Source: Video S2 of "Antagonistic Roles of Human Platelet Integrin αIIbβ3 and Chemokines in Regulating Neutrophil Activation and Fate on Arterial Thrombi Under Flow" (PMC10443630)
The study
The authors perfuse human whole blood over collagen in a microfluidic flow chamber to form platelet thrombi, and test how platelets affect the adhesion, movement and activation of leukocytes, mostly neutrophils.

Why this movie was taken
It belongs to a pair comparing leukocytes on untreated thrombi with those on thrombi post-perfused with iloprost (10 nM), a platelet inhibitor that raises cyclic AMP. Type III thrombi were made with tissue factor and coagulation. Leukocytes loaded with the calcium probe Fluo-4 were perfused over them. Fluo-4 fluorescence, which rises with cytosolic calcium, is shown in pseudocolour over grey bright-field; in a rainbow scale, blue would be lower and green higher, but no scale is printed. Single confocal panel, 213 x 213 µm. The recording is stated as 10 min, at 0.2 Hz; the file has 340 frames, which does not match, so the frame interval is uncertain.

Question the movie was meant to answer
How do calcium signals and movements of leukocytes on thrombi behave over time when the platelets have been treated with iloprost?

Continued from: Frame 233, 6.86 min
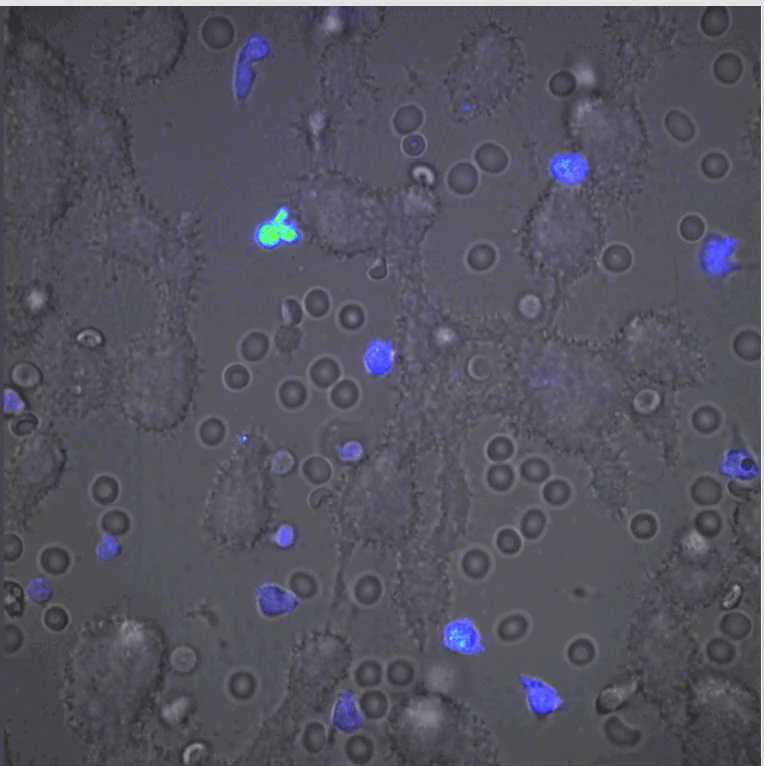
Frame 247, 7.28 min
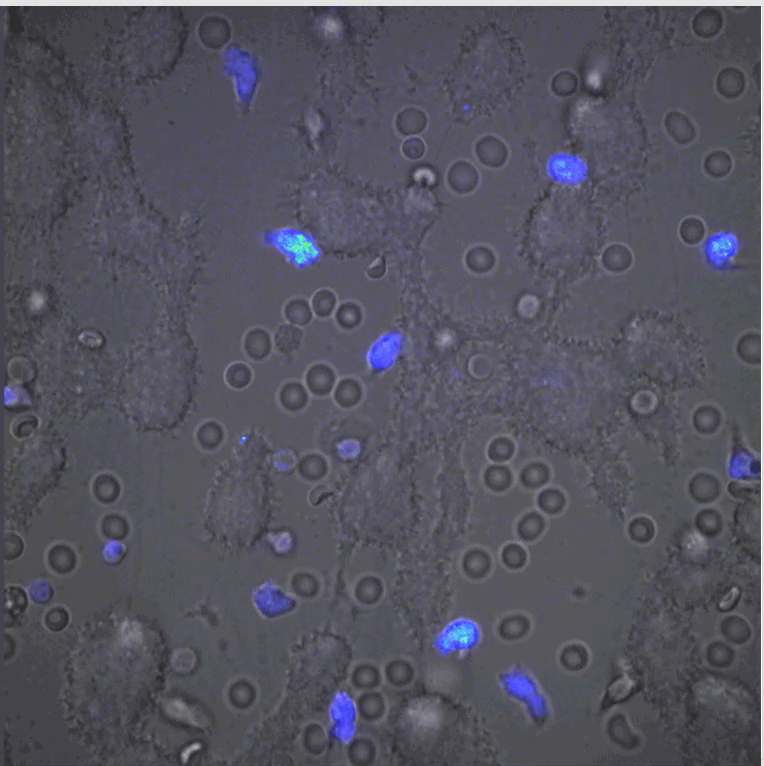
The repeatedly bright leukocyte resolves its two competing lobes and crawls to the thrombus edge while its calcium falls. It first draws one lobe back while Fluo-4 is still high. It then lengthens along the other and moves about 6 µm until its leading part meets the platelets, leaving a dim, tapered rear. Pumping probably now exceeds release and entry. The signal drops over several steps and stays highest in the leading part, though thickness may contribute. This cell had gained little ground while strongly active, so raised calcium and net migration can coincide, at least as the transient wanes.

The wedged cell stays low, so its quiet phase persists. The strand-tip cell brightens moderately as it compacts, and the field-edge leukocyte gathers into a sphere with a modest rise, so its earlier transient did not exhaust its signalling.

At low calcium, the central cell elongates and points a front onto the thrombus edge, and the strand-tip cell's lower neighbour stretches and advances about 5 µm.

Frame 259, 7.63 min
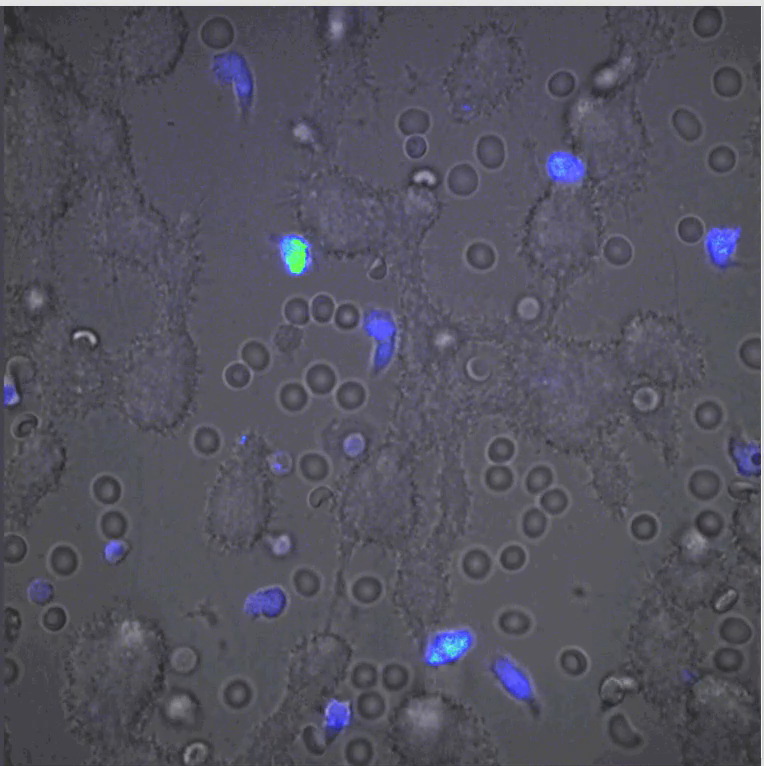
The wedged leukocyte breaks its quiet phase with a full calcium spike, so its signalling had paused rather than shut down. Fluo-4 jumps from low to near the top of the range within one sampled step, falls over the next few and returns to low with the cell still in place. Fast regenerative store release followed by slower pumping fits this shape.

The repeatedly bright cell rises one step earlier but stays high, drawing in its tapered rear and rounding back slightly from the platelets. Its contact was therefore not a lasting advance, and high calcium again accompanies contraction. The strand-tip cell brightens modestly, then eases as it crawls about 4 µm from the strand, so moderate calcium permits movement.

At low calcium, the central cell pushes a broad lobe along the thrombus edge, leaving a narrow rear. The lower-left leukocyte replaces its protrusion with one on the opposite side, reversing polarity. The strand-tip cell's neighbour advances about 6 µm, and the field-edge cell dims and spreads.

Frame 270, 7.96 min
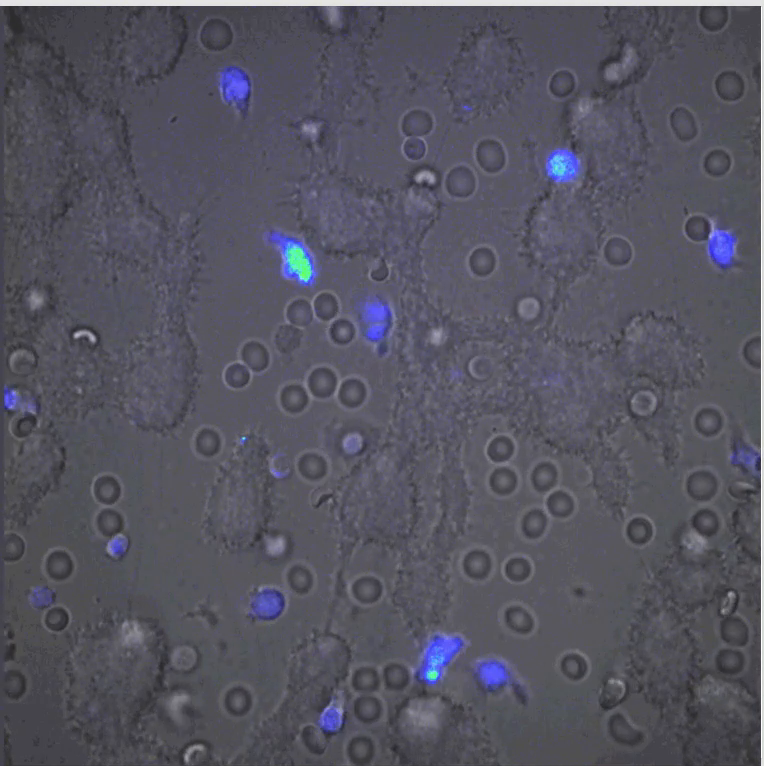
The strand-tip leukocyte is pushing out a new front with calcium concentrated at its leading tip. Fluo-4 brightens briefly, eases across the body, then builds into a small hotspot as the tip extends about 5 µm away from the strand toward the next thrombus. Local store release or entry at a new adhesion could cause this, although a thicker tip would also look brighter.

The repeatedly bright cell stretches between an anchored rear and a new front. Its dim rear tip stays put while the calcium-rich body moves about 2 µm away, so the rear is drawn out into a tail, as expected where adhesions have not released. Ahead of the body a short lobe appears with low signal and only then becomes filled with bright cytoplasm, so protrusion again does not need high calcium within the lobe itself. The wedged cell stays low until the last step, then rises slightly, so its signalling may be restarting.

At low calcium, the central cell turns its broad lobe into an advance of about 4 µm along the thrombus edge, drawing in its narrow rear. The strand-tip cell's neighbour moves about 5 µm toward it, trailing a thin tail. The lower-left leukocyte rounds up, so its reversed polarity was not maintained.

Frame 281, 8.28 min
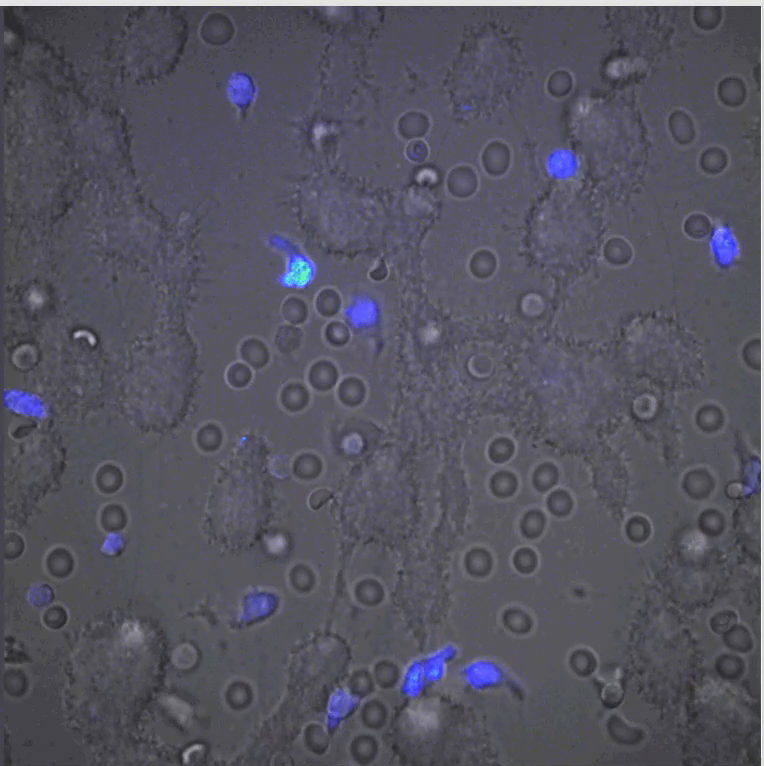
The strand-tip leukocyte splits its front as its calcium hotspot fades. A second lobe sprouts beside the hot tip with low Fluo-4 signal and grows over several steps while the rear narrows and the cell shifts about 5 µm from the strand. The hotspot dims instead of travelling into the new lobe, so local calcium probably does not fix where this cell protrudes; actin assembly at competing fronts is a likelier guide.

The repeatedly bright cell keeps stretching its anchored rear: the tail thins with its tip in place while the body draws about 3 µm farther away and pushes out a short opposite spike. Its calcium stays high at first, then becomes patchy and moderate as clearance gains, and the tail is still attached when calcium is lowest. The wedged cell drops to low within one sampled step and stays there, so its restart was only a brief rise.

At low calcium, the central cell moves about 4 µm off the thrombus edge, trailing a thin tail; the lower-left leukocyte repolarises with a tapered end, and another cell crawls in from the field edge.

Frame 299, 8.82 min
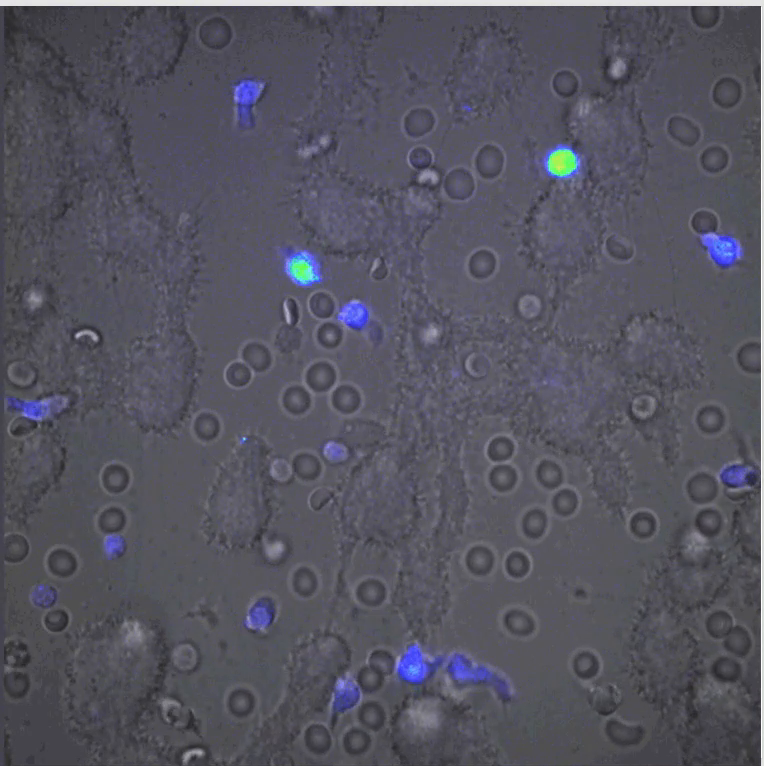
The repeatedly bright leukocyte draws in its tail as its calcium surges. The tail shortens slightly while its patchy Fluo-4 signal starts to recover; most of the tail then disappears in the same sampled step that the signal turns high across the body. The signal stays raised, then eases to moderate while the cell remains compact. In other work, calcium transients accompany myosin II activation as neutrophils retract the rear (PMC3392659), which would fit here. The order is unresolved, however, and compaction may add signal. The lower-left leukocyte also withdraws its tapered end, at low calcium, so a strong rise is not always needed.

The wedged cell fires again in place, climbing from low to near the top of the range over two steps and easing slightly by the end. It starts after the other cell's surge has peaked, again suggesting separate timing.

The strand-tip leukocyte merges its split front into a compact body back against the strand, calcium moderate and rear thin, so neither lobe won. Its neighbour stretches about 5 µm toward it. At low calcium, the central cell shifts about 3 µm, and the upper-left cell lengthens.

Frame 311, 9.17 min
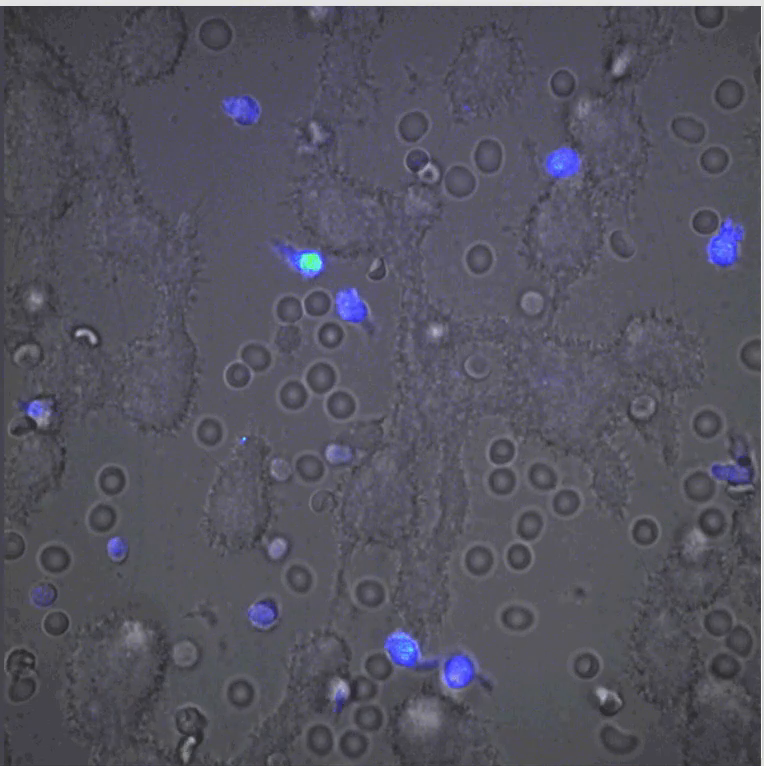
The strand-tip leukocyte and its neighbour gather into compact bodies, so their approach ends with little lasting contact. The neighbour draws its long body into a sphere with a short tail, probably through myosin contraction, and its Fluo-4 rises modestly, though rounding may contribute. The strand-tip cell moves about 5 µm away along the strand, calcium moderate and patchy, leaving a thin process between them.

The wedged cell stays high for several steps, then falls to low within one, as if release stops and pumps clear calcium quickly. The repeatedly bright cell stretches and shifts about 3 µm along the thrombus edge. It keeps calcium high in its leading body while its rear draws out dim, so raised calcium did not keep that rear retracted.

At low calcium, the upper-left cell withdraws its tail, turns and advances about 4 µm, and the field-edge cell sends out lobes. Two other cells shrink to small labelled patches beside refractile material; they may be lifting out of the confocal plane, so their dimming need not mean falling calcium.

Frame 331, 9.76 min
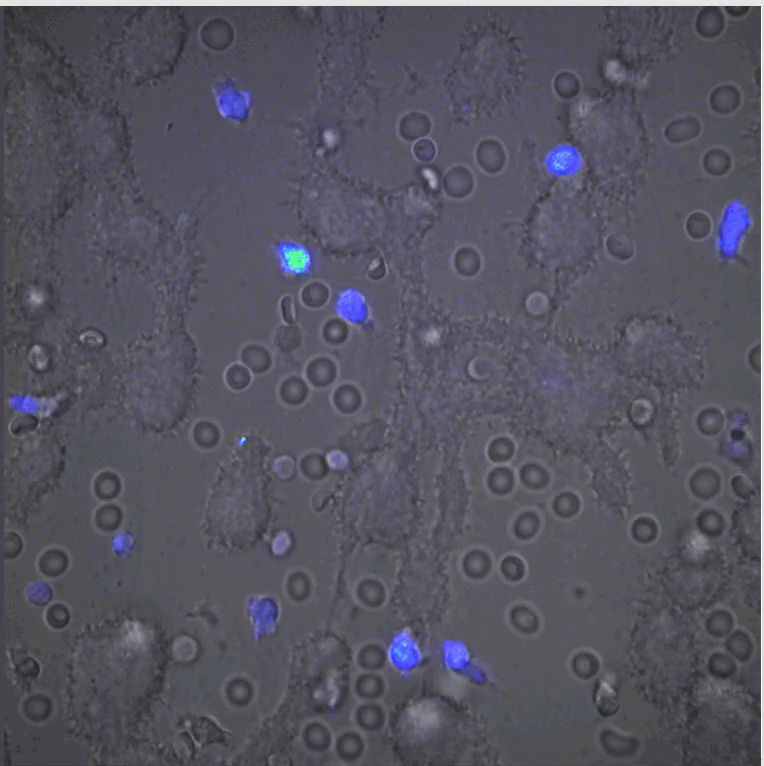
The field-edge leukocyte signals moderately before it repolarises. Its lobes fold into a compact body as Fluo-4 rises, then a new front extends and the cell stretches about 5 µm along the field edge while calcium falls to low. Contraction during the transient followed by actin-driven outgrowth would fit, although compaction may exaggerate the rise.

The wedged cell fires again in place, but more weakly: Fluo-4 climbs from low over two to three images to about half its usual peak, then declines over the next three to near low. Partly filled stores or weaker stimulation could limit this spike. In the repeatedly bright cell, calcium spreads through the body, then shrinks to a smaller core as the body moves back into its tail. The tail tip stays put, so this rear served as an anchor for reversal.

At low calcium, the strand-tip cell's neighbour moves about 3 µm toward the strand, trailing a broad tail. The lower-left cell extends a lobe, and the upper-left cell advances about 3 µm. The strand-tip cell stays moderate and loses its process. A labelled cell near the edge fades beside refractile material, perhaps leaving the focal plane.

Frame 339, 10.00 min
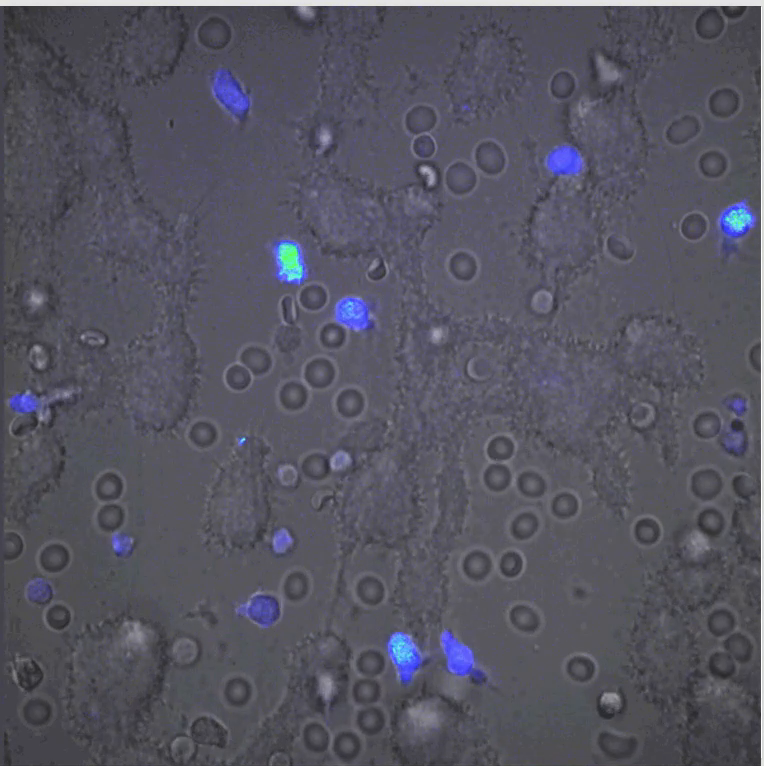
Four leukocytes raise their calcium late in this interval, so signalling continues to the end of the recording. The repeatedly bright cell pushes out a lobe about 3 µm long with low Fluo-4 signal, and only later does calcium rise within it, joining the hot body. This again suggests that actin-driven outgrowth starts first and store release or entry spreads into the new front, though a thin lobe also looks dim. The strand-tip cell brightens at about that time as it elongates, and the central cell rounds up with a modest, speckled rise.

The field-edge cell abandons its stretched shape: it contracts into a sphere with a short, dim tail as its signal climbs to moderately high, though thickness may add to this. All four rises fall within the last few images, so a shared soluble cue is possible, but the wedged cell meanwhile fades to low and stays there, so any such cue is not acting uniformly.

At low calcium, the strand-tip cell's neighbour extends about 3 µm toward the strand, the upper-left cell elongates and advances similarly, and the lower-left cell rounds its body around a new sideways spike.

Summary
Leukocytes, probably mostly neutrophils, stay motile and excitable among platelet thrombi that keep nearly the same outlines throughout. Elsewhere, platelet P-selectin and chemokines capture neutrophils and trigger store release, integrin activation and crawling; those molecules are unlabelled here.

The leukocytes behave differently from one another. The cell wedged between thrombi moves only about 2 µm overall and fires eight full spikes, near 0.9, 1.5, 2.0, 3.4, 4.8, 5.6, 7.4 and 8.8 min, and a weaker one at 9.6 min; some rise in one image, others ramp over several. It holds a plateau around 5.9-6.4 min and is then quiet until 7.4 min. The repeatedly bright cell peaks at 0.77 min and spends long periods at raised Fluo-4, rounding at 2.60 min and later lobing, for a net shift of about 8 µm. The strand-tip cell covers about 26 µm at low calcium by 2.60 min. It brightens as it pauses at the platelet strand, then moves more slowly at moderate calcium. The central and upper-left cells crawl mostly at low calcium. The field-edge cell fires near 4.6 min and again, less strongly, by 10.00 min. Rises in different cells do not coincide clearly more often than chance, so timing is probably set largely within each cell.

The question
The leukocytes here produce recurrent, mostly unsynchronised calcium transients and keep crawling, turning and reshaping to 10.00 min, although the wedged cell's last spike is its weakest. The strongest signals are those of the repeatedly bright cell at 0.77 min and the wedged cell's spikes. Migration shows in the changed positions of the central, upper-left and strand-tip cells.

The movie answers only if it is the iloprost recording, and that is not established. File order cannot decide it, because the paper's files do not follow the order of their descriptions: the first of the other two shows the annexin A5, P-selectin and CD15 experiment listed as Video S3. The remaining Fluo-4 recording, evidently the other half of this pair, holds one well-labelled leukocyte and a faint one. The labelled cell reshapes and shifts about 6 µm but stays low throughout, whereas about twelve labelled objects per image are followed here, and several spike. If iloprost quietens leukocytes through the platelets, the quieter recording would be the treated one and this would be the untreated control; that is an inference from the expected effect, not evidence. The two fields also differ in cell number and dye loading, with round leukocyte-like cells lacking label in the other, so the contrast cannot measure a drug effect. Iloprost could also act on neutrophils directly, since they carry the prostacyclin receptor (PMC11270934).

Each image is stored twice, giving 170 different images: 3.5 s apart if the file spans 10 min, or 14 min in all at the stated 0.2 Hz. Spike intervals and speeds are therefore uncertain by about 1.4-fold.

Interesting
1. The wedged leukocyte switches between spiking, plateau and silence while almost immobile, with peaks about 0.5 to 1.8 min apart. Confinement or sustained platelet contact might drive this; on P-selectin, force from flow promotes neutrophil calcium bursts that come from stores (PMC5291781). The pattern is clear, the cause speculative. Test: compare wedged and free cells, with blockade of P-selectin, Orai1 or Piezo1, with and without flow.

2. Lobes sometimes grow before calcium rises in them, as at 6.86 and 10.00 min, and the strand-tip hotspot did not set its next front (8.28 min). The repeatedly bright cell's anchored tail, by contrast, retracts in the same step as a calcium surge before 8.82 min. Actin may choose the front and calcium act later on contraction or rear release. Confidence is moderate, since thin lobes look dim and compaction brightens cells. Test: ratiometric calcium with an F-actin reporter, plus local calcium uncaging.

3. The strand-tip cell and its neighbour start about 17 µm apart, separate to about 33 µm by 3.1 min as the first crawls to the strand, and end about 15 µm apart. The neighbour may follow a relay signal such as LTB4, or both may favour the platelet strand; since they end about as close as they began, chance is also plausible. Confidence is low: one pair. Test: block the LTB4 receptor BLT1 and compare many tracked pairs with randomised positions.

